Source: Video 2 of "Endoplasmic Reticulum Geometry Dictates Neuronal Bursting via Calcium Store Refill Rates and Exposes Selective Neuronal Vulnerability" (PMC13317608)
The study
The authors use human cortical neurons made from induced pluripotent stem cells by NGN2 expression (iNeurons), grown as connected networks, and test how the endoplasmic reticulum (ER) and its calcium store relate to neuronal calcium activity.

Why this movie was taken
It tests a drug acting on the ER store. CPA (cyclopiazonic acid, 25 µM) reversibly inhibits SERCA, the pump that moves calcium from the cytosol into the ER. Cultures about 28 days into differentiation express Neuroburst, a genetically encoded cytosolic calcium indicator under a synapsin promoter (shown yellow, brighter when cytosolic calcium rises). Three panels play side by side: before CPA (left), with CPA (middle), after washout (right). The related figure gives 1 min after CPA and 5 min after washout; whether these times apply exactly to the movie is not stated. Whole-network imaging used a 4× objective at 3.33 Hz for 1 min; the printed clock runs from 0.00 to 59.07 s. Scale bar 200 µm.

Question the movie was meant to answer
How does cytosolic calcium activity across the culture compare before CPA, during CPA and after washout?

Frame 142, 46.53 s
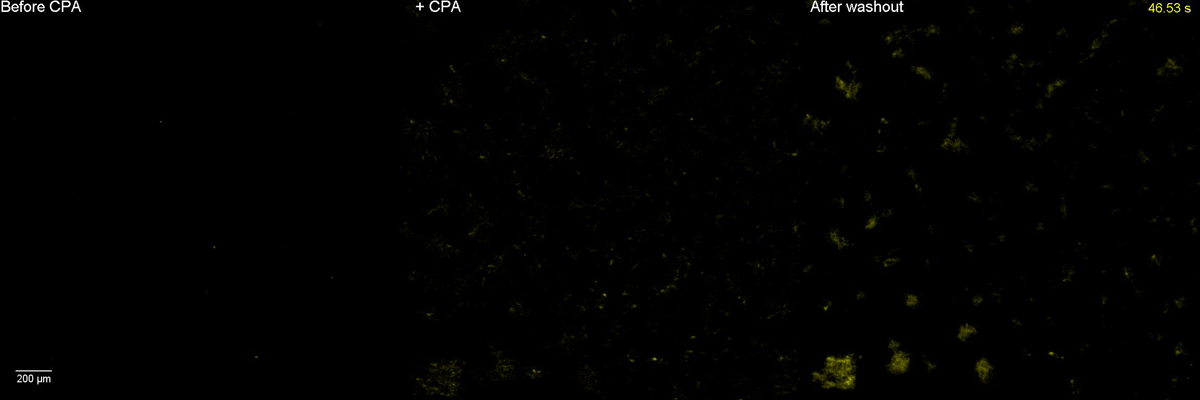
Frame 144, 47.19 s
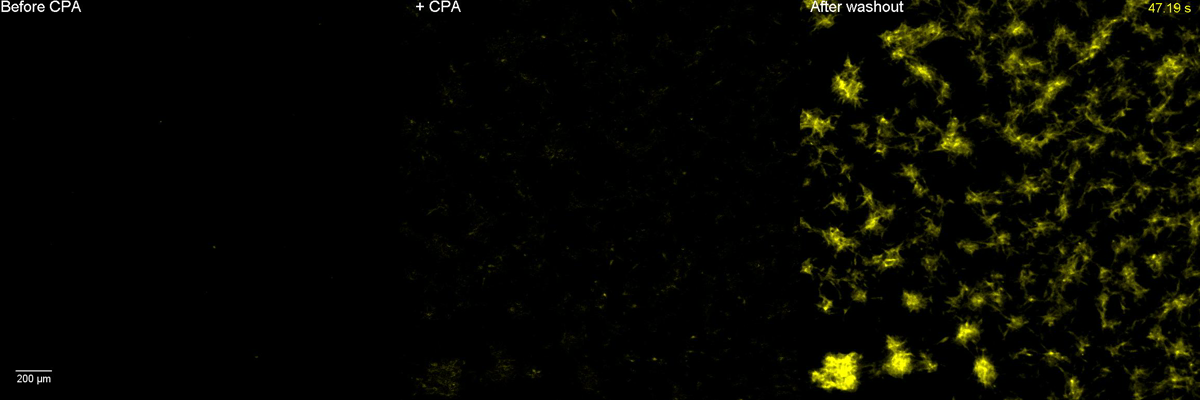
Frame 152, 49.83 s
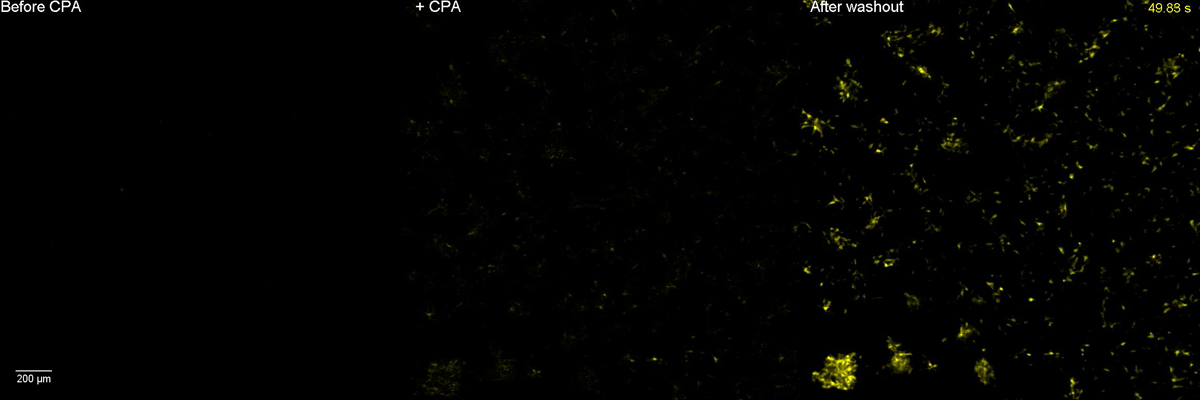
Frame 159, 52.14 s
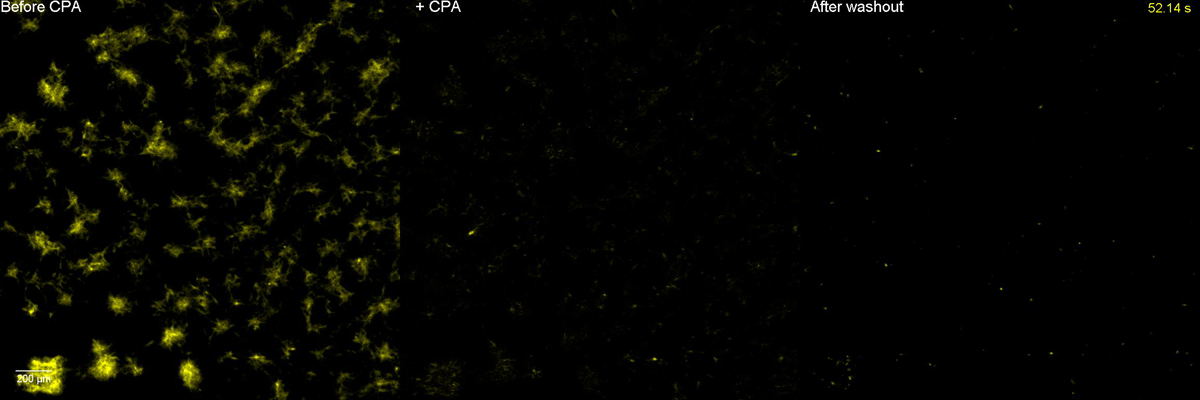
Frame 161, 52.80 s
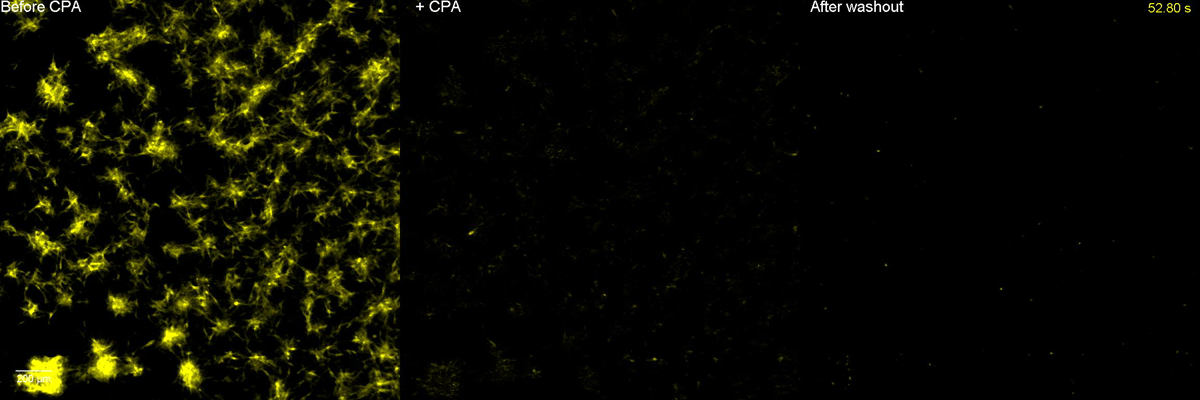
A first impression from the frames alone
A slow, weak, shared calcium rhythm remains under CPA after the fast bursts are lost. Seen: no burst occurs under CPA in the minute. Many clumps nevertheless brighten together and slowly at about 20.5-22.8 s and again from about 57 s to the end, with smaller rises near 36, 43 and 46.5 s. The frame at 0 s also shows widespread signal that fades. Each larger rise takes seconds, whereas a drug-free burst rises in about 1 s, and it reaches only a small fraction of burst signal. Inference: CPA may remove the explosive recruitment step but leave a slow network drive, such as asynchronous firing or shared modulation. Store leak with store-operated entry is an alternative, but it does not readily explain why distant clumps rise and fall together. Spacing of the larger events may be near the drug-free 18-20 s interval, but there are too few events to claim this.

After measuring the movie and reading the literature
Faint shared calcium rises persist during CPA
In one culture filmed for one minute with its calcium-store pump blocked, the big network bursts stop, but the whole field still brightens faintly together at least once, at roughly one percent of burst size; this may be the weak remnant of the same bursts, though the cause was not tested.

Untested first: no electrical recording, blocker or second recording under CPA was available, so the cause stays open. This is one culture over one minute.

These human neurons normally fire together every 18-20 s. CPA blocks the pump that fills the ER calcium store, and the authors report that the shared bursts stop. The first reader saw something weaker remaining, and part of that holds.

No burst occurs under CPA. With blinking cell bodies masked, the dim clumps and processes still rise together: at 22.4 s in 72 of 72 areas, and again from about 57 s until the clip ends, also 72 of 72. Rises at 36 and 42 s involve 67 and 63 areas; that at 52 s is borderline, and those at 6.3 and 46.9 s fail. The areas correlate at 0.59 against a null near zero, yet 167 active cell bodies do not (0.06). The main event is about 1% of a burst on the displayed scale and takes 1.3 s to rise, against 0.8 s for a burst. Its map resembles the burst map (0.63; end rise 0.73).

Three parts do not hold. The glow at time zero is largely a whole-field start-up fade, a rhythm is not shown, and 'takes seconds' overstates the slowness. An illumination change is unlikely but not excluded: background is clipped, and resting brightness predicts the 22 s map almost as well as bursts do. Video 5 after RTN3 shows no such event, but an injection test found it too insensitive to count as a control.

The best explanation, inferred, is that the rises are stumps of bursts: the network is still triggered but the ER adds little. The authors' separate CPA trace shows bursts shrinking into small spikes, which they call gradual run-down. With BTP2, which blocks refilling, two small events of 8% and 6% arrive on the old interval, the second with a weak spatial match. The authors report that field potentials persist in BTP2.

Fig 1D probably plots this recording, but so small a shared event cannot be read there. The paper therefore partly contains the finding. Small 'burstlets' without calcium amplification are a known idea in breathing circuits. What remains new is modest: here, 'bursts stop' may mean 'bursts fall below view'. Longer CPA recordings with electrodes and unclipped images would decide.

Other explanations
1. Lamp or focus fluctuation exposed by a low display threshold, about 0.17. For: a start-up fade is real; the 22 s map correlates 0.63 with frame 1 and with resting brightness, and partial correlation barely separates burst map from frame 1 (0.38 against 0.33); background is clipped; Video 5 after RTN3 is too insensitive to serve as an instrument control. Against: background does not move as in the fade, drift is tiny, 4 of 22 steady spots fall during the event, and the end rise favours the burst map more clearly (0.55 against 0.19).
2. Partial pump block or early recovery, with the end rise the start of a real burst, about 0.12. The clip ends too soon.
3. Asynchronous firing with a shared slow modulation (first reader's version), about 0.11. For: somata uncorrelated, several weak events at irregular spacing. Against: the 22 s event is a discrete pulse in 72 of 72 areas.
4. Store leak and store-operated entry, about 0.05. May explain the upward baseline drift from 10 to 56 s, as may slow image drift of about 0.9 px; it does not readily explain a shared pulse.

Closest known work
Nearest: PMC13317608 (source, opened in passages and figures). Same cells and drug; it reports burst run-down and plots small late spikes in one trace. Left as new: that in the Video 2 recording, described as having stopped, 72 of 72 areas still share at least one weak rise.
PMC9023056 (opened, passages; burstlet model): a small network rhythm survives when calcium amplification is removed and only full bursts are lost; it also cites conflicting SERCA-block experiments. Differs: brainstem, model, electrical readout.
PMC6927941 (opened, passages): striatal neurons; thapsigargin and store-operated entry; slow single-cell oscillations lasting up to about 300 s rather than shared pulses.
PMC12347522 (opened, search words for stores and SERCA gave no match): not informative here.
PMC6964920 (search result only): experimental burstlets. No iNeuron paper on residual shared events under CPA was found in the searches.

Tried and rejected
Rejected: 0 s signal as mainly calcium. Not shown: a period in CPA. Rejected: rises at 6.3 and 46.9 s as shared events under a local-baseline test (37 and 27 of 72). Rejected: stage drift as the cause at 22 s. Rejected: bright somata alone as the source; masked pixels still rise, though the active regions carry 52% of the signal. Withdrawn after an injection test: Video 5 after RTN3 as a negative or instrument control, since it cannot detect a pulse of this size. Not relied on: a longer train of evenly spaced BTP2 peaks in the raw mean, because after about frame 610 map correlations (0.07-0.17) barely reach the all-times 95th percentile of 0.15; the event near 607, measured at frame 603, is itself only 0.14, so it rests on amplitude (6%) and timing.

